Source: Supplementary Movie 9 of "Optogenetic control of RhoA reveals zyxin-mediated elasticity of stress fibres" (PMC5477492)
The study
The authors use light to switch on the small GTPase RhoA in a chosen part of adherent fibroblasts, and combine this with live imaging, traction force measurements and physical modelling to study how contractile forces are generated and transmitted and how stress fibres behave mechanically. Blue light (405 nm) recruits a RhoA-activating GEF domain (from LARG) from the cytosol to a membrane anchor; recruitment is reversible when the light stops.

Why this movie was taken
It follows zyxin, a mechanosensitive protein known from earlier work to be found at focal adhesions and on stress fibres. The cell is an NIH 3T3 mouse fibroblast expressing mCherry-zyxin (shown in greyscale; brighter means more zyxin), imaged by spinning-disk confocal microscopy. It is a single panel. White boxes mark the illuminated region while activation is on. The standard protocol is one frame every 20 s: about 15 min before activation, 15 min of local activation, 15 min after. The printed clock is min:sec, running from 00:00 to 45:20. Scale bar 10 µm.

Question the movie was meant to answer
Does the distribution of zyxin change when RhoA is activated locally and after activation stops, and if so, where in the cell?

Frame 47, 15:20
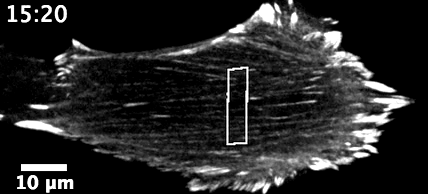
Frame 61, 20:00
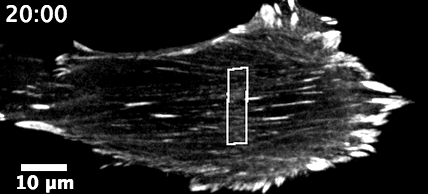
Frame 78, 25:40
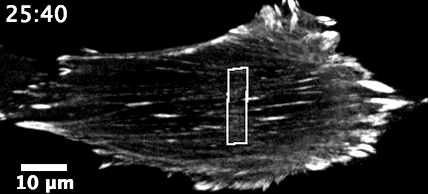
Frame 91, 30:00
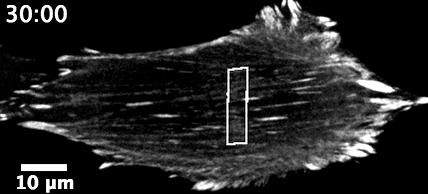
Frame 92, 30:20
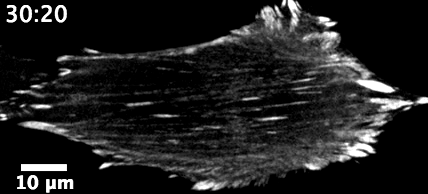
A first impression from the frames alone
The zyxin haze does not follow accumulated compaction of the fibres. Fibre material flowing into the strip could concentrate zyxin without new binding, so I made a rough mass-balance check. The strip is about 4.3 µm wide along the fibres (from the scale bar). Inward displacement of about 1.7 + 1.4 µm by 20:00 predicts about 1.7-fold enrichment, and about 3 + 3 µm by 30:00 predicts about 2.4-fold. The haze does the reverse: it is about threefold at 20:00, peaks at 20:20-22:00, then eases while inflow continues. It disappears by about 38:40 although more than half of the displacement remains. Compaction may contribute, especially to the plateau, but zyxin seems to follow RhoA state or current force more than accumulated shortening. Bleaching and a small focus change limit the comparison.

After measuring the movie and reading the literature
Zyxin build-up does not follow total fibre shortening
In one cell made to contract in a lit strip, zyxin stops building up after about five minutes although fibres keep sliding in, so it does not simply add up with sliding; but sliding combined with steady loss of zyxin explains the curve as well as fresh binding does.

This is one cell and one activation. It has no inert marker, zyxin FRAP or force map, so mechanism is untested.

When RhoA is switched on in a strip, fibres slide in from both sides and could carry zyxin with them. The first reader argued that zyxin does not follow the accumulated sliding. I measured both.

Zyxin climbs for five minutes, is highest near frame 62, eases to light-off and then falls. Inflow is only 60% complete at frame 61, continues to light-off, and 49% of the displacement remains at frame 134. Accumulated inflow is the worst of three models under all six references tried (R2 0.22-0.59). That core point holds.

Much of the surrounding argument does not. The threefold rise is a clipped-display effect; Fig. 5c gives about 1.65-fold, just what compaction predicts at 20:00. The easing is no steeper than that of the far region and is almost absent against local references. Disappearance depends on the reference too: 6-36% of the excess may persist.

Most important, carriage need not accumulate. Inflow with steady loss fits as well as or better than a simple light switch under every reference (0.87-0.91 v 0.77-0.91), so the first reader's own refuter is largely met. Labels also leave before fibres return in the three other movies measured; in a zyxin-null cell myosin gain falls to 18% with 85% of displacement left. The authors already state that stress-fibre proteins turn over in tens of seconds. Uncoupling from displacement is ordinary.

Evidence for binding set by the present state is modest. Haze gain does not match inflow band by band, a weak test, and the loss time needed for carriage, 14-37 min, seems long. Some zyxin marks outside the strip brighten with it: 15 of 34 interior marks, nine peaking with the strip. But 19 of 34 do not, and only 10 of 74 peripheral marks do. The paper reports a similar minority, about 20% of adhesions (Supplementary Fig. 1c). In a different cell, strain energy peaks mid-light and eases, which would suit a tension reading.

The paper plots the zyxin curve (Fig. 5c) and, separately, displacement (Fig. 4d), and draws zyxin as recruited by strain in the strip (Fig. 6). No passage I read compares them or tests carriage. The nearest outside work shows zyxin gathering briefly at stretched sites and leaving adhesions in 7-8 min when Rho-kinase is blocked.

What is left as new is the comparison itself: zyxin is not a tally of shortening. That it adapts while contraction continues is possible; I give it 18%.

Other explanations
1. Inflow with loss (about 35% as main supply). For: R2 0.87-0.91 under six references, equal to or above the light step's 0.77-0.91; predicted and measured enrichment agree at 20:00. Against: long loss time, undershoot, no band-by-band match (above).

2. Pure accumulated compaction with bleaching (under 5%). For: R2 0.94 if strip loss is free. Against: needs 3.2% per frame against a far-region slope of -0.27% per frame before light; with loss capped at 0.6%, R2 0.50.

3. 405 nm optical or photochemical artefact (about 3%). For: light precedes each image (Methods). Against: no step at frame 47, minutes-long rise and decay.

4. Bleaching or focus produces the easing, not the rise (about 50% for the easing). For: far region falls as fast; dip at frame 92 (clipped mean 27.9 to 25.7, then about 27). Against: fibre sharpness about steady (1.02 at frame 91, 1.10 at 92, 0.99 at 93); Fig. 5c eases after the authors' correction. The far region itself rises 22% in light, so it is a poor control.

5. Falling tension produces the easing (about 30%). For: 11 of 15 rising interior marks have lost over 5% of their peak ratio by frames 83-91, also expected from bleaching; in one paxillin cell strain energy peaks mid-light and eases (Supplementary Fig. 4c). Force not measured here.

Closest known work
- PMC5477492 (source; opened), nearest. Same: this cell, zyxin curve, and displacement separately. New here: only the direct comparison of the two, in one cell.
- PMC3749209 (opened in passages). Same: transient zyxin and paxillin recruitment at stress-fibre strain sites via LIM domains. Differs: spontaneous extension with actin thinning.
- PMC3767655 (opened in passages). Same: zyxin leaves adhesions within tau 7-8 min when Rho-kinase is blocked. Differs: HeLa adhesions, drug.
- PMC11118565 (opened in passages). Same: force-regulated zyxin-actin binding. Differs: purified proteins. It cites Sala & Oakes 2021 (testin and RhoA), a probable follow-up that I could not find or read.
- PMC5309899, PMC8112686: listings only, not opened.

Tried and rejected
- Fold-change from display grey: black level clipped.
- Mass balance by amplitude: depends on the unknown pedestal and carried fraction.
- Free-loss bleaching fit: impossible rate.
- Five hand-picked distant marks: replaced by all 108 segmented marks, which weakened the claim. Two of the five (A and D) fell well below baseline by the end (0.34 and 0.49), so bleaching or disassembly is mixed in.
- Single far-region bleaching correction: region responds to light; five references with and without pedestal instead.
- Row-wise test: gain v strip baseline rho -0.51, confounded by fibres crossing rows; v flank rho 0.15, p 0.24.
- Residual band after light: 6.6 v sham SD 3.5, not claimed.
- MLC amplitudes: up to 64% of strip pixels saturated.
- Right-side displacement is noisy between bands (0.12-2.66 µm at frames 47-61).

